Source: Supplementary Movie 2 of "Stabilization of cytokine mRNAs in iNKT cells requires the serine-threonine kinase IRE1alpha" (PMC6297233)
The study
The authors delete IRE1α in mouse T cells, including iNKT cells, with CD4-cre and compare these mice with controls to test what IRE1α does in iNKT cells. One part uses multiphoton microscopy to image the liver of living mice.

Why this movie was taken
It is the recording after intravenous α-galactosylceramide (α-GalCer), a lipid that stimulates iNKT cells through their T-cell receptor; Supplementary Movie 1 is the steady-state recording. Left panel: control mouse (IRE1α WT, CXCR6 gfp/− IRE1α F/F). Right panel: IRE1α KO mouse (CXCR6 gfp/− CD4cre;IRE1α Δ/Δ). Green: GFP from the CXCR6 locus, used as the reporter for liver iNKT cells. Blue strands: collagen fibres at the liver periphery, seen by second harmonic signal. Bright blue spots: autofluorescent retinoid-containing lipid droplets in hepatic stellate cells. The faint orange-brown signal is not explained. Each panel is drawn in a gridded box. Mice were imaged for 2 h after injection; frame interval and scale are not given, and no clock is printed.

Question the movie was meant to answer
How do the green cells behave in the liver after α-GalCer, and does this differ between the two genotypes?

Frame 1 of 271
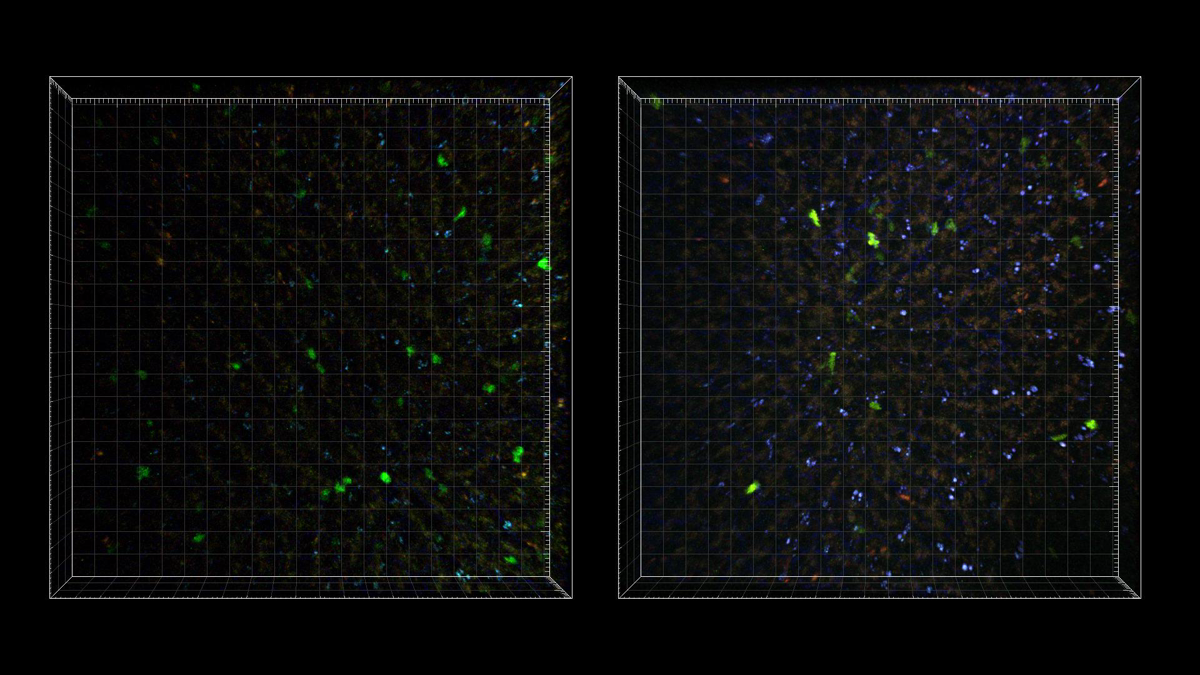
The liver's resident iNKT cells live in the sinusoids, the narrow capillaries between plates of hepatocytes. In other intravital work they crawl along these vessels, with or against the blood flow, surveying CD1d on Kupffer cells, endothelium and other liver cells. When CD1d presents α-GalCer, their T-cell receptor normally delivers a stop signal, and the cells arrest and rapidly secrete cytokines such as IFN-γ and IL-4. That burst loads the ER with protein, which is where IRE1α, through XBP1 splicing, could matter. The movie asks whether T cells lacking it behave differently after the lipid arrives.

At this first time point, CXCR6-GFP cells lie scattered as individuals or small groups in both livers, among stellate cells marked by their retinoid droplets. Many control cells look compact, though a few are elongated. Several knockout cells are stretched, as crawling lymphocytes often are, but one frame cannot show whether any cell is moving or arrested. The control field holds roughly twice as many clear GFP cells. That could reflect fewer iNKT cells without IRE1α, but signal is uneven across both fields, so depth or local sampling could also explain it. CXCR6-GFP can also mark some other lymphocytes, so identity is probable for each cell.

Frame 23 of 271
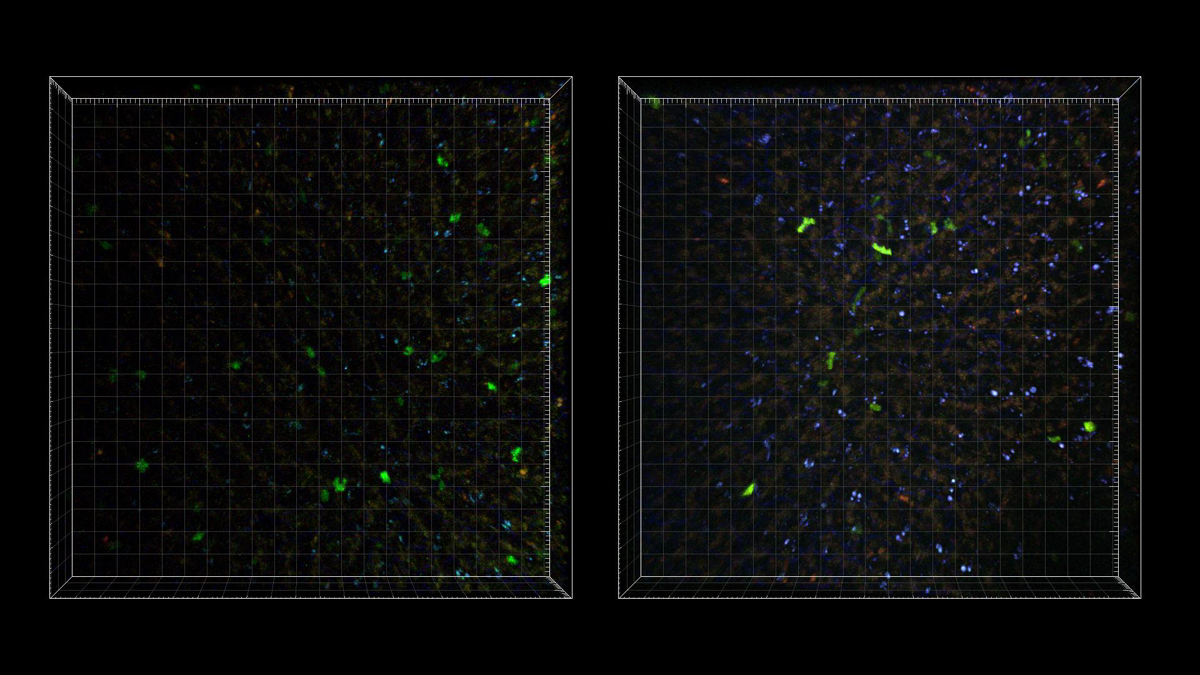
Most CXCR6-GFP cells in both livers are already holding position. In the steady-state recording of these same two fields, a typical cell of either genotype moved about two cell lengths over ten time points, and the fastest tenth about five; here a typical cell moves a small fraction of one. The arrest is thus a real change in behaviour, consistent with a T-cell receptor stop signal, although inflammatory cytokines also arrest these cells in other work (PMC7527534). Stellate droplets barely shift, so tissue drift does not explain the remaining displacements.

The arrest is incomplete. One bright control cell creeps one to two cell lengths and an elongated neighbour shortens. In the knockout, the two brightest upper cells each shift by roughly a cell length, bending and stretching, while a dim cell below them crawls about three cell lengths, still at patrol pace. Such changes need active actin remodelling, so these cells are probably probing nearby surfaces or still crawling in the sinusoid.

If the movie spans the 2 h evenly, this interval is about 10 minutes. So far IRE1α looks dispensable for slowing, but the knockout sample is small.

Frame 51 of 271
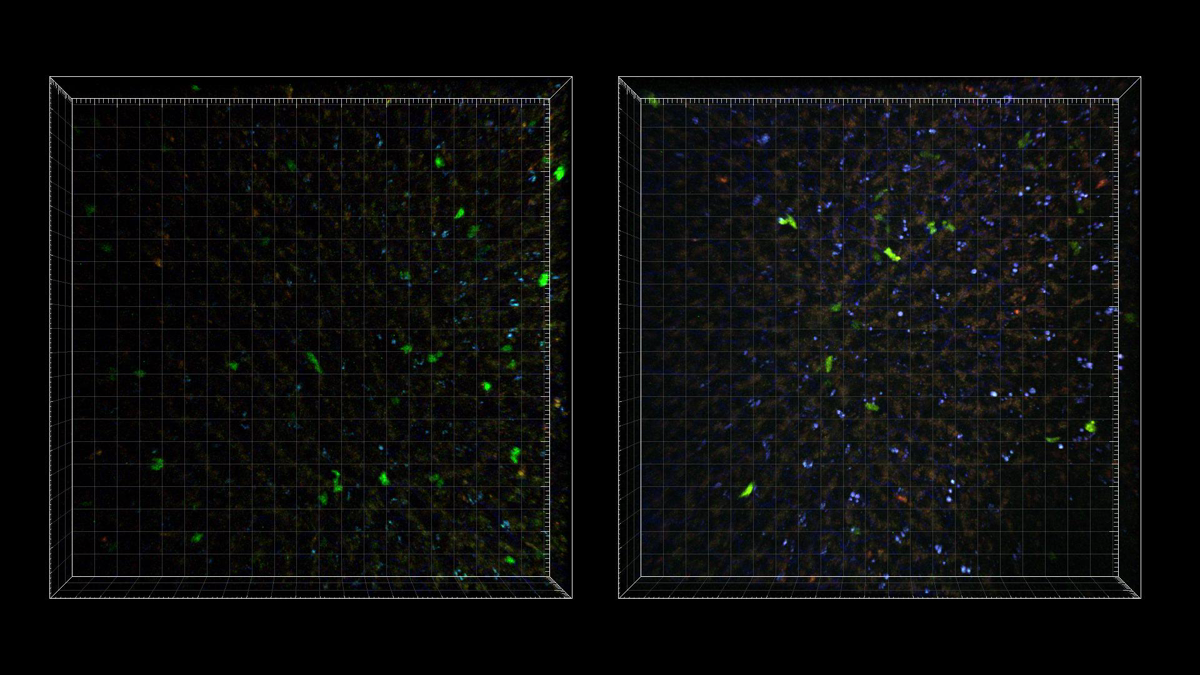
The arrest is holding in both livers, and one straggler stops in view. In the knockout, the dim cell that was crawling travels another one to two cell lengths, halts around frame 39 (about 17 minutes if time is even) and then stays put. A T cell without IRE1α can therefore go from patrol to arrest early in the recording. The forked upper cell withdraws one arm and extends another toward a stellate cell, then pulls its body after it; by the end it overlaps that cell's droplets, although overlap in this view does not establish contact. Its bright neighbour inches forward.

In the control, one bright cell creeps about a cell length, stretches thin, then returns to its starting point and rounds up, as if tethered to one stretch of sinusoid, perhaps by a CD1d-bearing cell. Another control cell enters at the field's edge and crawls two to three cell lengths over about ten minutes before pausing; that steady progress fits crawling better than delivery by blood. A dim mid-upper cell creeps a similar distance. Most others barely shift, and no clear difference in arrest has emerged.

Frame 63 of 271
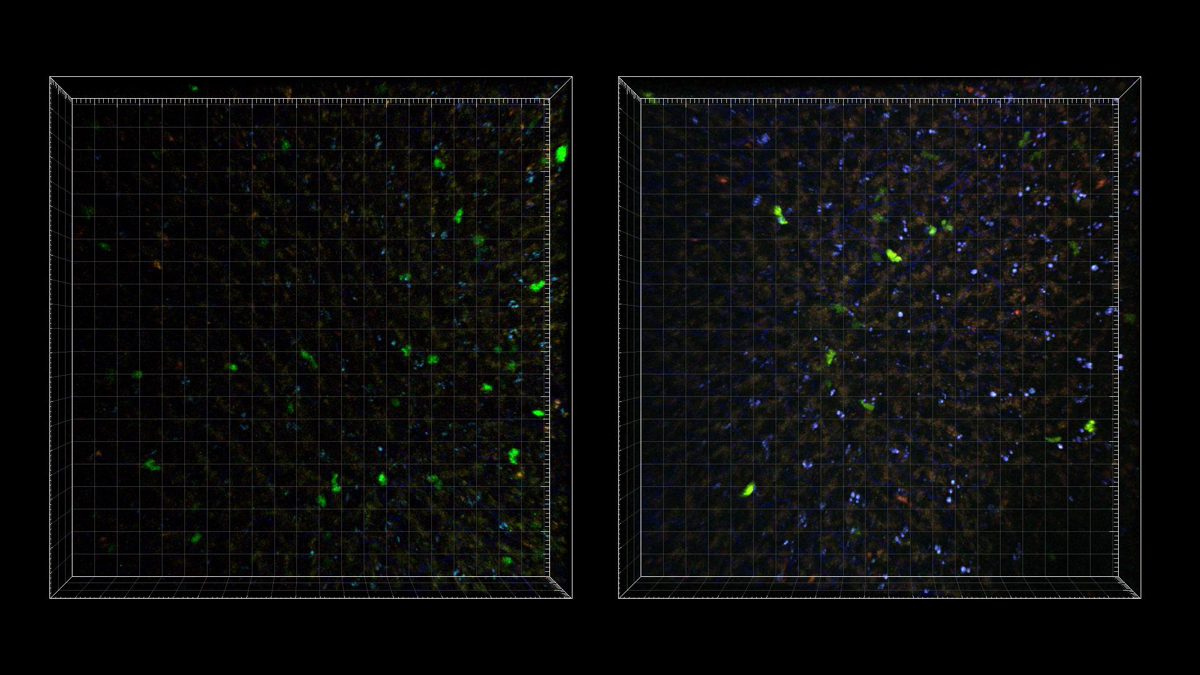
Most CXCR6-GFP cells in both livers remain arrested, but a few control cells show that the population is not sealed off. One bright control cell, absent until late in the interval, is fully bright at its first time point, compact at first, then flatter. Blood probably delivered it to a sinusoid where it adhered, since a cell crawling up from outside the imaged depth would be expected to brighten gradually. Along the field's edge, the cell that crept inward last interval backs up by one to two cell lengths, so its advance was local exploration rather than travel. A dim mid-upper cell creeps on about two cell lengths, while another swings its long axis and shifts about a cell length, amid stationary stellate droplets.

In the knockout, the forked upper cell holds, then pivots and shifts about a cell length. Its bright neighbour barely advances, a lower elongated cell shortens in place, and the dim cell that stopped earlier stays stopped. IRE1α therefore still seems dispensable for both arrest and shape change; the single arrival seen only in the control is too little evidence for a genotype difference in recruitment.

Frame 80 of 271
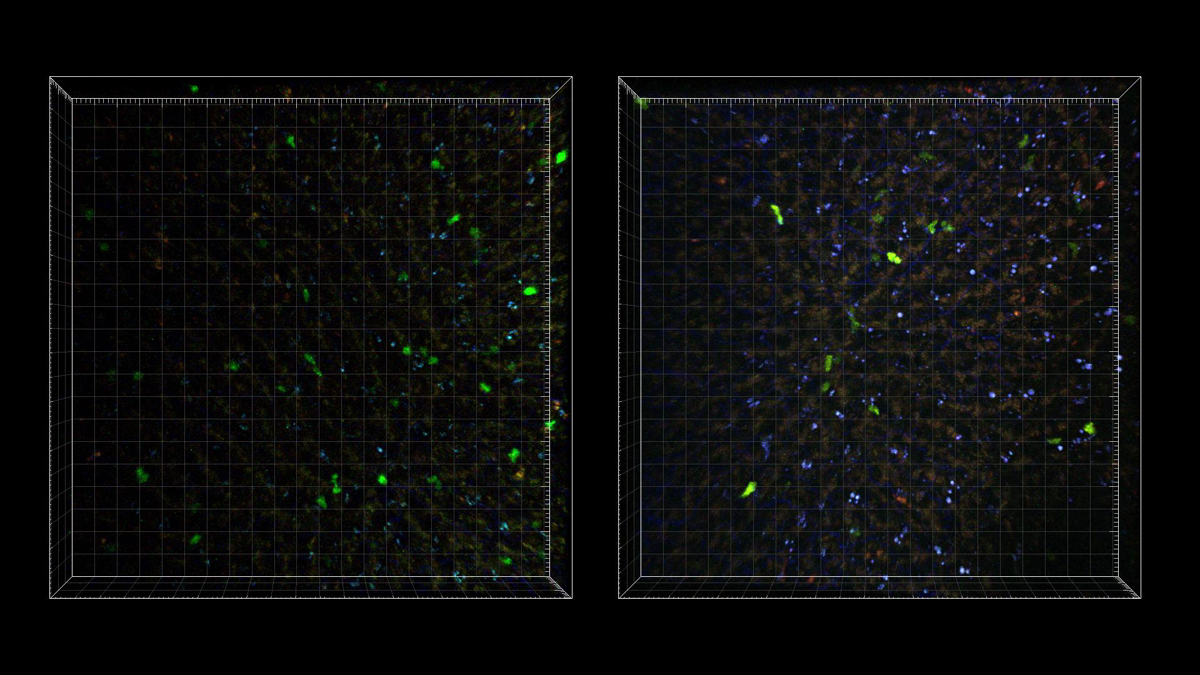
Arrest still dominates in both livers, and most CXCR6-GFP cells turn over their edges without leaving their stretch of sinusoid. In the control, the newcomer from the last interval creeps one to two cell lengths, then settles, so a freshly adhered cell can arrest too. The bright cell near the field's edge advances about half a cell length, flattens, then rounds up and stays, while another swings its long axis in place. A dim cell also emerges in mid-field late in the interval, brightening over several minutes in one place, which fits crawling up into the imaged depth better than sudden adhesion from blood.

In the knockout, the forked upper cell straightens with little net travel and its bright neighbour stays put. A dim central cell shifts roughly a cell length and becomes thin, and a small GFP body brightens below another. That body may be a lobe of the same cell or a separate cell, so appearances may not be unique to the control. Without IRE1α, T cells still combine arrest with local probing; cytokine output, where ER stress would matter, is invisible here.

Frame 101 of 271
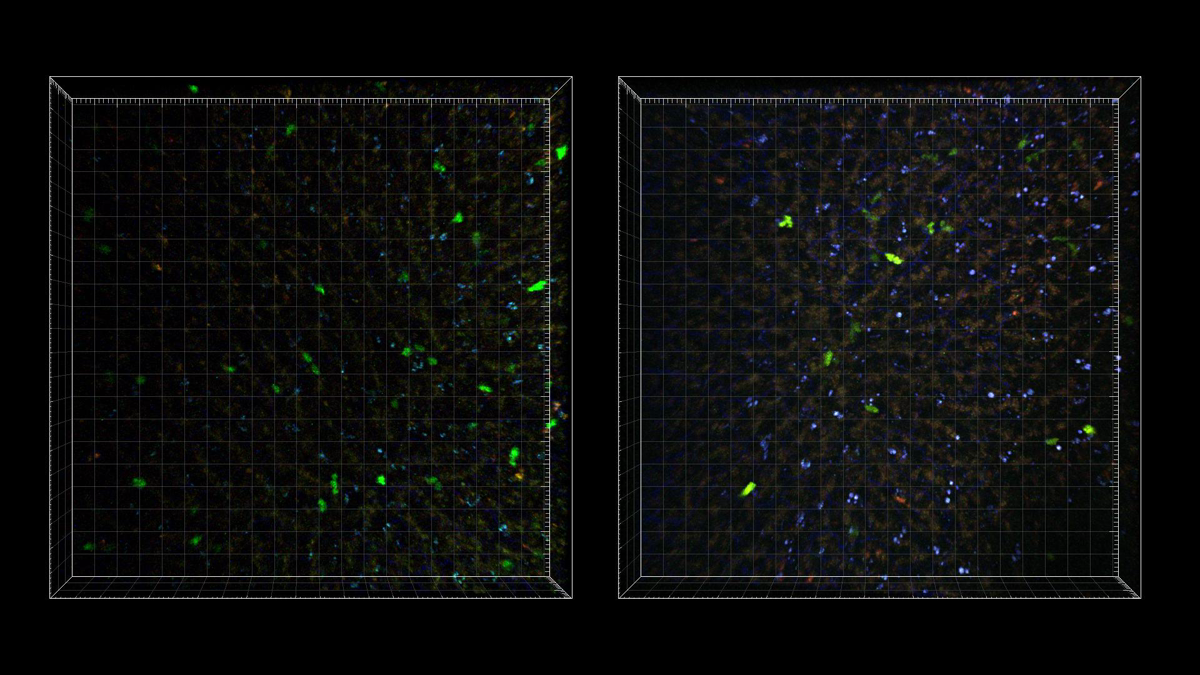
Arrest persists in both livers, but it catches up with some cells later than others. In the knockout, a dim cell crawls about four cell lengths and draws up beside a stationary GFP cell near the end of the interval, probably sharing its sinusoid or antigen-bearing partner. The forked upper cell bends, spreads sideways and gathers into a lobed body after advancing about a cell length; its neighbour holds. The small body below another knockout cell shrinks and vanishes, which fits a retracted lobe or a departure.

In the control, a dim cell emerges late and crawls about two cell lengths, still patrolling. The bright cell near the field's edge stays round for about half the interval, then extends and shifts by about a cell length past fixed stellate droplets. An elongated control cell does the reverse, drawing in abruptly at the end. A mid-field cell fades, then brightens one to two cell lengths away, probably by crawling through depth, although a replacement cell is possible. Stopping has not shut down the cytoskeleton, and both genotypes still contain a few travellers.

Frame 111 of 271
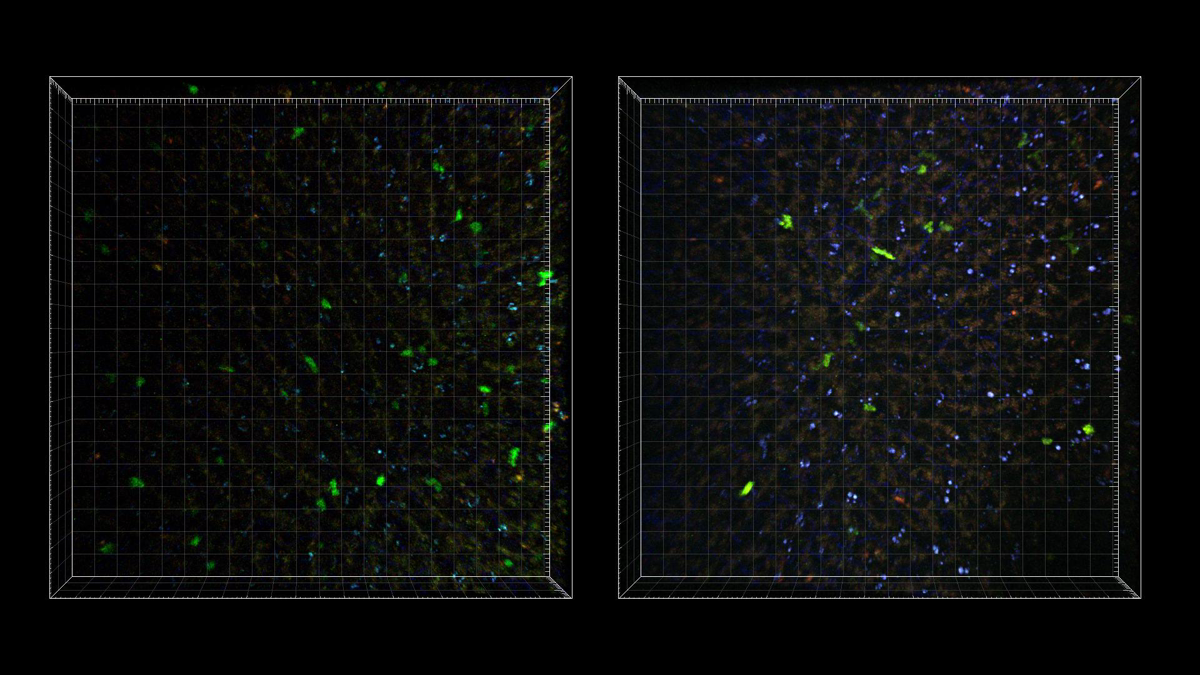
The arrest still holds for most CXCR6-GFP cells, but a minority in both livers are crawling steadily rather than just reshaping. In the knockout, a cell comes into view in the upper field and covers about three cell lengths, the longest run of the interval, so T cells without IRE1α remain capable of directed crawling. The forked cell's bright neighbour stretches into a thin rod, perhaps squeezing along a sinusoid, and the forked cell stays put, still lobed.

In the control, the dim crawler that emerged last interval advances another two cell lengths, and a mid-field cell creeps one to two past fixed stellate droplets. Two adjacent GFP bodies become one elongated profile, either a single cell redistributing its bulk or two overlapping. The stretched cell at the field's edge draws up into a lobed shape, while a bright cell above it dwindles until almost nothing remains. That gradual loss fits crawling out of the imaged volume better than abrupt detachment into blood. Movers in both genotypes suggest variable antigen engagement, though some may be CXCR6-GFP cells that do not recognise α-GalCer.

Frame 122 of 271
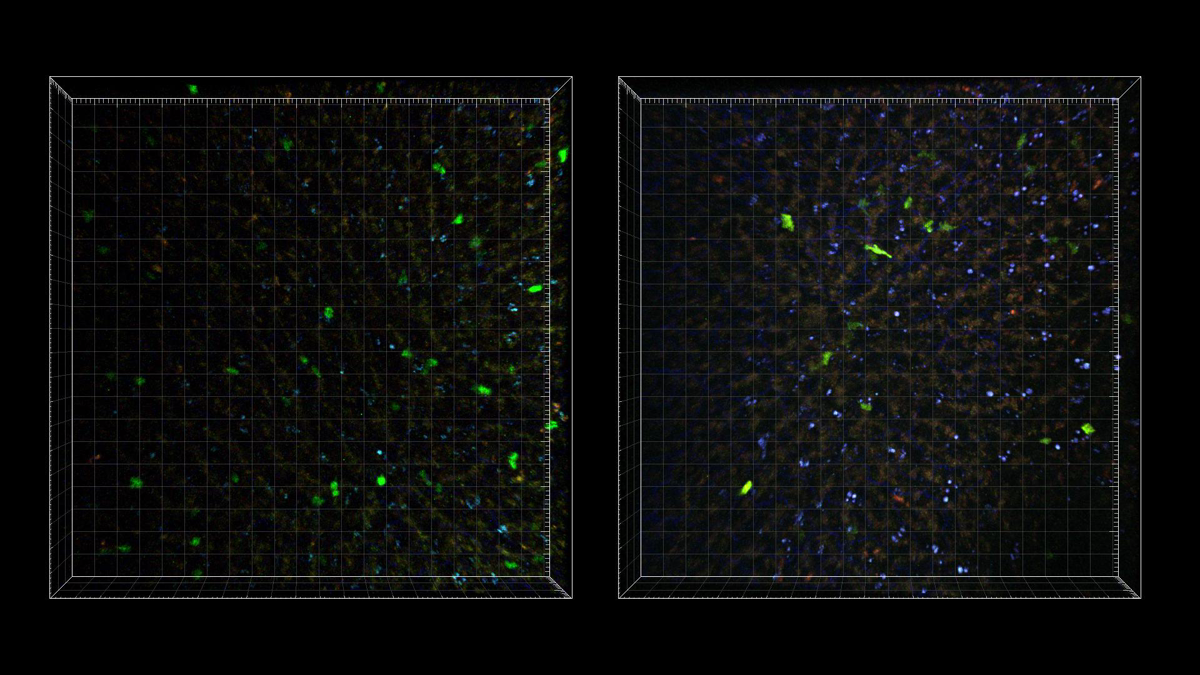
The arrest remains partial: most CXCR6-GFP cells stay put in both livers, but one knockout cell now travels farther than any bright neighbour. This upper cell advances step by step for three to four cell lengths past stationary stellate droplets, a pace at least as fast as typical patrolling in the steady-state recording of this liver. That persistent path looks like crawling along a sinusoid, so losing IRE1α does not prevent directed migration. It may have met too little antigen or may not recognise α-GalCer. Nearby, the rod-shaped cell bends and gathers bulk at one end, leaving a thin extension, while the previously forked cell becomes blockier in place.

In the control, the lobed edge cell compacts, then moves inward about a cell length late in the interval, a pause-and-go pattern. Another cell above it brightens over several frames, which fits crawling back into the imaged volume. The dim crawler reaches a stationary bright cell lower down until their profiles merge, though overlap does not prove contact. An elongated mid-field profile resolves into two small bodies, more likely overlapping cells than division. One knockout crawler does not establish a genotype difference.

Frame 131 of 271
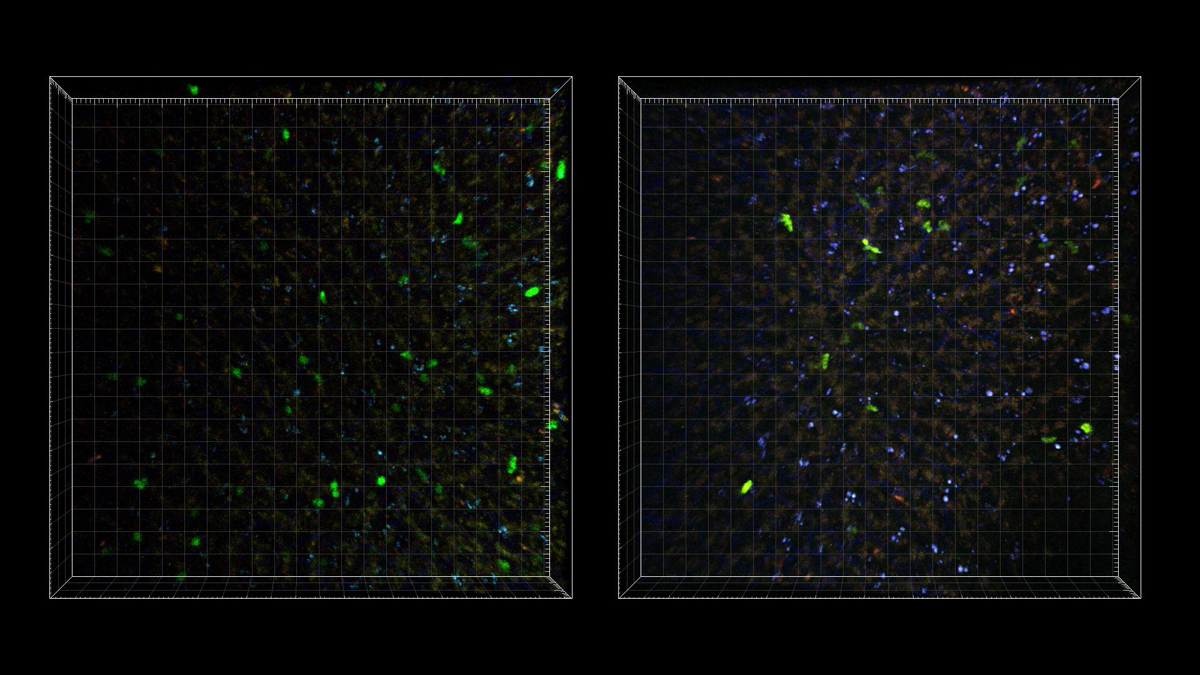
Arrest still dominates in both livers, but the few crawlers behave like patrolling cells, pausing, turning and passing others. In the control, the dim crawler emerges on the far side of the stationary bright cell it had overlapped and carries on, while the bright cell stays put; meeting an arrested neighbour is not enough to stop it. A rounded mid-field cell narrows and turns back, retracing one to two cell lengths, and a broad cell higher up draws into a slim body and moves about one. Nearby stellate droplets stay put, so the cells are moving themselves. The bright edge cell also shifts and lengthens, while most neighbours only reshape.

In the knockout, the crawler pauses for a minute or two, stretches, turns sharply and advances about two cell lengths at much the same pace as before. The rod-shaped cell gathers its bulk at one end while its thin extension shortens, as if actomyosin contraction were pulling in a trailing tail. The previously forked cell narrows in place. Pause-and-go crawling thus occurs in both genotypes, perhaps reflecting intermittent engagement with CD1d-bearing cells.

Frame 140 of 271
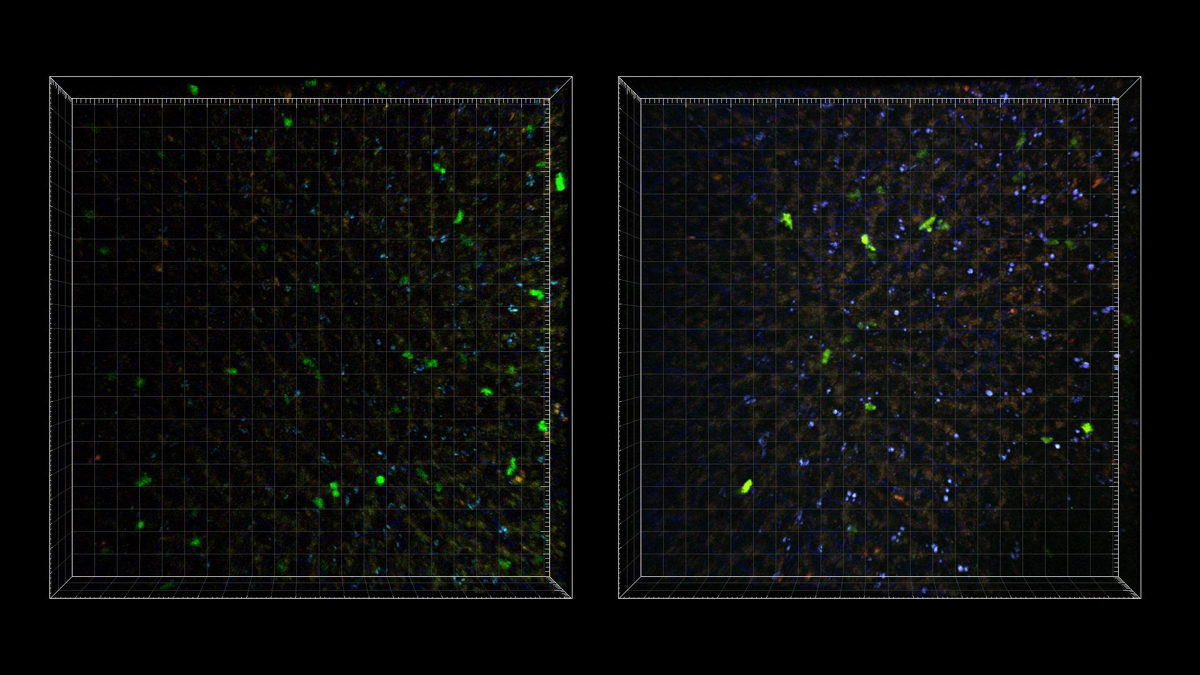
A knockout crawler arrests in view. The upper cell that had been patrolling covers its last two to three cell lengths, reaches two GFP cells that have stayed in one place, and stops against them by about frame 138, forming a compact trio. They may share a sinusoid or an antigen-bearing cell, and overlap in this view does not prove contact, but the stop itself shows that T cells lacking IRE1α can switch from crawling to holding. The rod-shaped cell rounds its bulk at one end while its tail swings and dims, and the forked cell spreads its arms again in place.

In the control, the arrest holds for most cells, yet the dim crawler moves on another two to three cell lengths, leaving the bright cell it passed. The mid-field cell that had turned back creeps about a cell length and fades progressively, which fits leaving the imaged depth better than sudden detachment into blood. Bright edge cells shift by roughly a cell length; one gathers, then bends and lengthens. Stellate droplets stay put, so these are cell movements. Arrest and crawling coexist in both livers.

